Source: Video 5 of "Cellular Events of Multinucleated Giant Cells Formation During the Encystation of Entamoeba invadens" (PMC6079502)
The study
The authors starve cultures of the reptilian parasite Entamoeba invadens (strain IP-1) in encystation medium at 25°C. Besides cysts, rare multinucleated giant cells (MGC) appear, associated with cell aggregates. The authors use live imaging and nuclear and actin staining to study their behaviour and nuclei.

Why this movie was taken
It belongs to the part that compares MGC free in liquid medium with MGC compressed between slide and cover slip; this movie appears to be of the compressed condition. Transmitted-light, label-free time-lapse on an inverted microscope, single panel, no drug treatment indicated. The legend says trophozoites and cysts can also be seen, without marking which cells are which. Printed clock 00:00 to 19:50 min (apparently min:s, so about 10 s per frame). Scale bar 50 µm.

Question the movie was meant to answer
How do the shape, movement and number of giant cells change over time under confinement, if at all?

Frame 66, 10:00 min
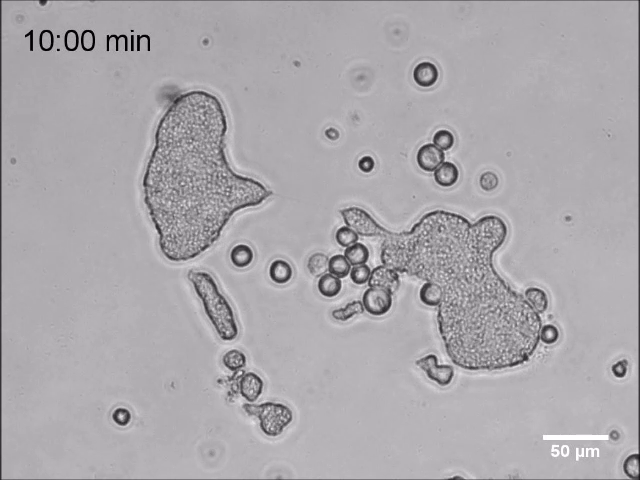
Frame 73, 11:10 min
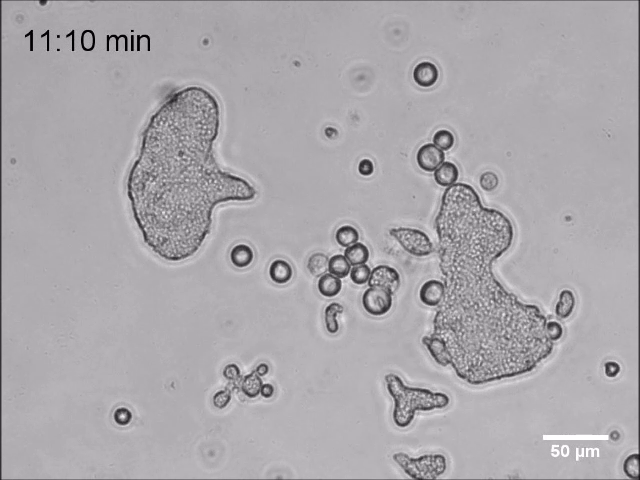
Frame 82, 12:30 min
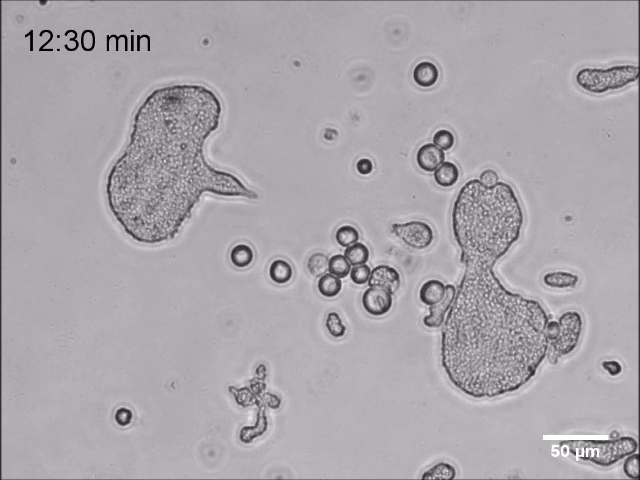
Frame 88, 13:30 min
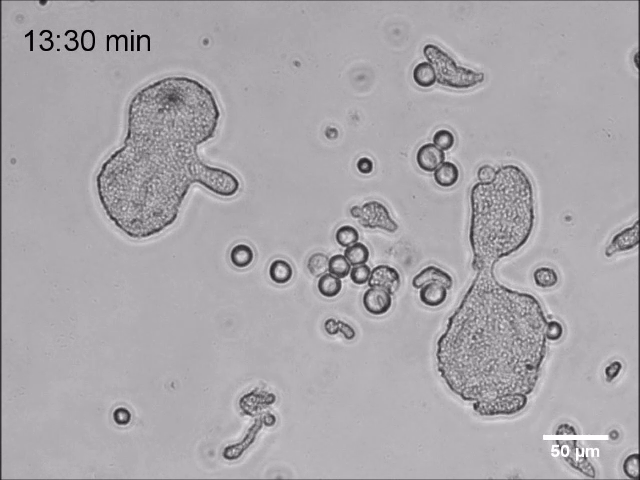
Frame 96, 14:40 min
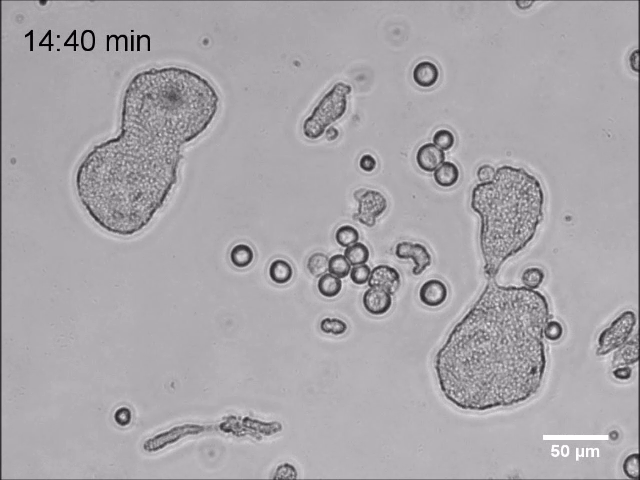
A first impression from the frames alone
The site of a broken bridge seems to become the notch or waist of the next split, roughly at right angles to the previous split. Seen: after the first break the rounded daughter keeps its stump mid-flank. The flanks on either side spread, and by 14:10 the last of the tail lies in the new waist. On the second daughter, the fragment's link meets the concave side from which the neck forms (11:20-12:30). On the larger product, a notch opens close to the old thread attachment and deepens as both shoulders advance (17:30-19:50). Each new axis is roughly perpendicular to the previous bridge. Inference: the old bridge site stays a contractile or non-protrusive rear, so new fronts form on both sides and pull apart. One scission would then set the plane of the next, giving serial fission without a spindle cue. The smaller product is a counterexample: its waist formed away from its tail and relaxed. This is one lineage, and confinement or nearby cysts could also set the axes.

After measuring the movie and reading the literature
Torn bridge sites may not set next split
In 3 of 4 daughters of one squeezed giant amoeba the torn bridge ended up near the inner side of the next bend or waist, but in the only daughter that completed another split a notch at the opposite edge was already there about seven minutes before the first tear, so the scar cannot by itself have started that split.

Two tests needed for the proposed cause could not be run: no marker shows a contractile rear at the old bridge, and there is only one lineage with serial splitting that can be followed. The one test that could be run, order in time, came out against it in the daughter that split again.

The first reader proposed that the scar of one tear becomes the waist of the next. The proximity is there in 3 of 4 daughters. In the left daughter the shrinking tail ends beside, not in, a new notch, 13 then 6 µm from the waist end. In the right daughter the stump fragment is linked next to the neck's left end, by eye. In the larger later product a bend of 9.5 to 22 µm lies 3-14 µm from the projected thread position. The smaller product fails at 53-66 µm. In the left daughter the long axis is 59-79° from the parent's; the other angles were not measured.

This is weaker than it sounds. Only 1 of the 3 supporting daughters completed another split. The left one is still bridged at the end. The larger product is a bend about 50 µm across, the bend predates loss of the thread, and by narrowest chord its mark is mostly 16-56 µm away, no better than 18-54% of random points.

In the right daughter the neck's other end is a notch between two lobes on the side away from the bridge. It is measurable at frame 8, about 12 µm deep at frame 34 and about 20 µm at the first tear near 08:30. The trace is broken at frames 46-50 by trophozoites, and a neighbouring cell may inflate it. Against a general rule, the left half's early far notch vanished and its final waist formed after the tear, so early notching holds in 1 of 2 daughters.

Other movies gave 0 of 2: a Video_4 daughter drags its stump and moves on undivided, and a Video_7 daughter keeps its tail without a waist. Both watches are about two minutes, so absence is weak. In Fig. 5A the large cell protrudes on its old bridge side.

My preferred account, untested, is ordinary polarity: the bridge is the rear, the leading side broadens and divides, and the tail is left on the concave side. A rear bias, nearby cysts and chance all remain possible.

The source paper reports serial cytofission and states that sites are random without measuring them; Fig. 4B is this movie. No other paper was opened, and the search was cut short.

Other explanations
1) The old bridge site is a lasting contractile or non-protrusive cortex that sets the next plane (about 15%). For: 3 of 4 daughters, A and C at 3-14 µm (2-14% of random points). Against: B's notch precedes the scar; D fails; in Video_4 the upper daughter keeps its stump and moves on without a second waist; in Video_7 the left daughter keeps its tail from 05:42 to 07:21 without a waist, both short watches; in Fig. 5A the large cell protrudes on the old bridge side and its deepest notch lies below the bridge. The decisive test, live myosin II or F-actin, cannot be run on this label-free movie.
2) Cysts or trophozoites set the axes (about 12%). For: B's stump is held by the cyst cluster and a cyst lies beside the forming waist. Against: A and C reshape in nearly open space.
3) Chance (about 13%). One lineage, landmarks chosen after seeing the movie, the random-point null ignores that a rear is usually concave, and C fails by the chord measure.
4) Imaging artefact: not supported; cells segment cleanly and the sequence is continuous.

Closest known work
Nearest paper opened, and the only one: PMC6079502 (source). Same: serial fission of confined giant cells by opposed movement, this very movie. Differs: does not relate one split site to the next and calls sites random. Left as new: only the one-lineage description that the torn bridge lay near the next concavity in 3 of 4 daughters and that in B a far-side notch preceded the tear. Not opened, known only from search-result abstract openings: PMC10150694, neutrophil-like cells with competing fronts after an obstacle splits the front, without fission; PMC7349700, multinucleate Dictyostelium cleaving by unilateral furrows between microtubule asters; PMC12824319, giant multinucleate Dictyostelium that keep polarity and motility. Four searches ran; three more, including one on Dictyostelium cytofission, were refused because no calls were left, so the literature check is incomplete.

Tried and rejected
Two local-contrast segmentations and one global threshold rejected because the outline lay outside the halo or included the border or vignette. For C the narrowest chord was judged a poor site measure in a bent cell and concavity depth was preferred; both are reported because the choice favours the observation. D at frames 116-129 not scored: tail mark could not be followed. Video_6 not tracked: crowding. Right-hand product of Video_7 not scored: overlapping lobes. Not done: randomised test across independent lineages, axis angles for B and C, pre-break notch test for C and D.

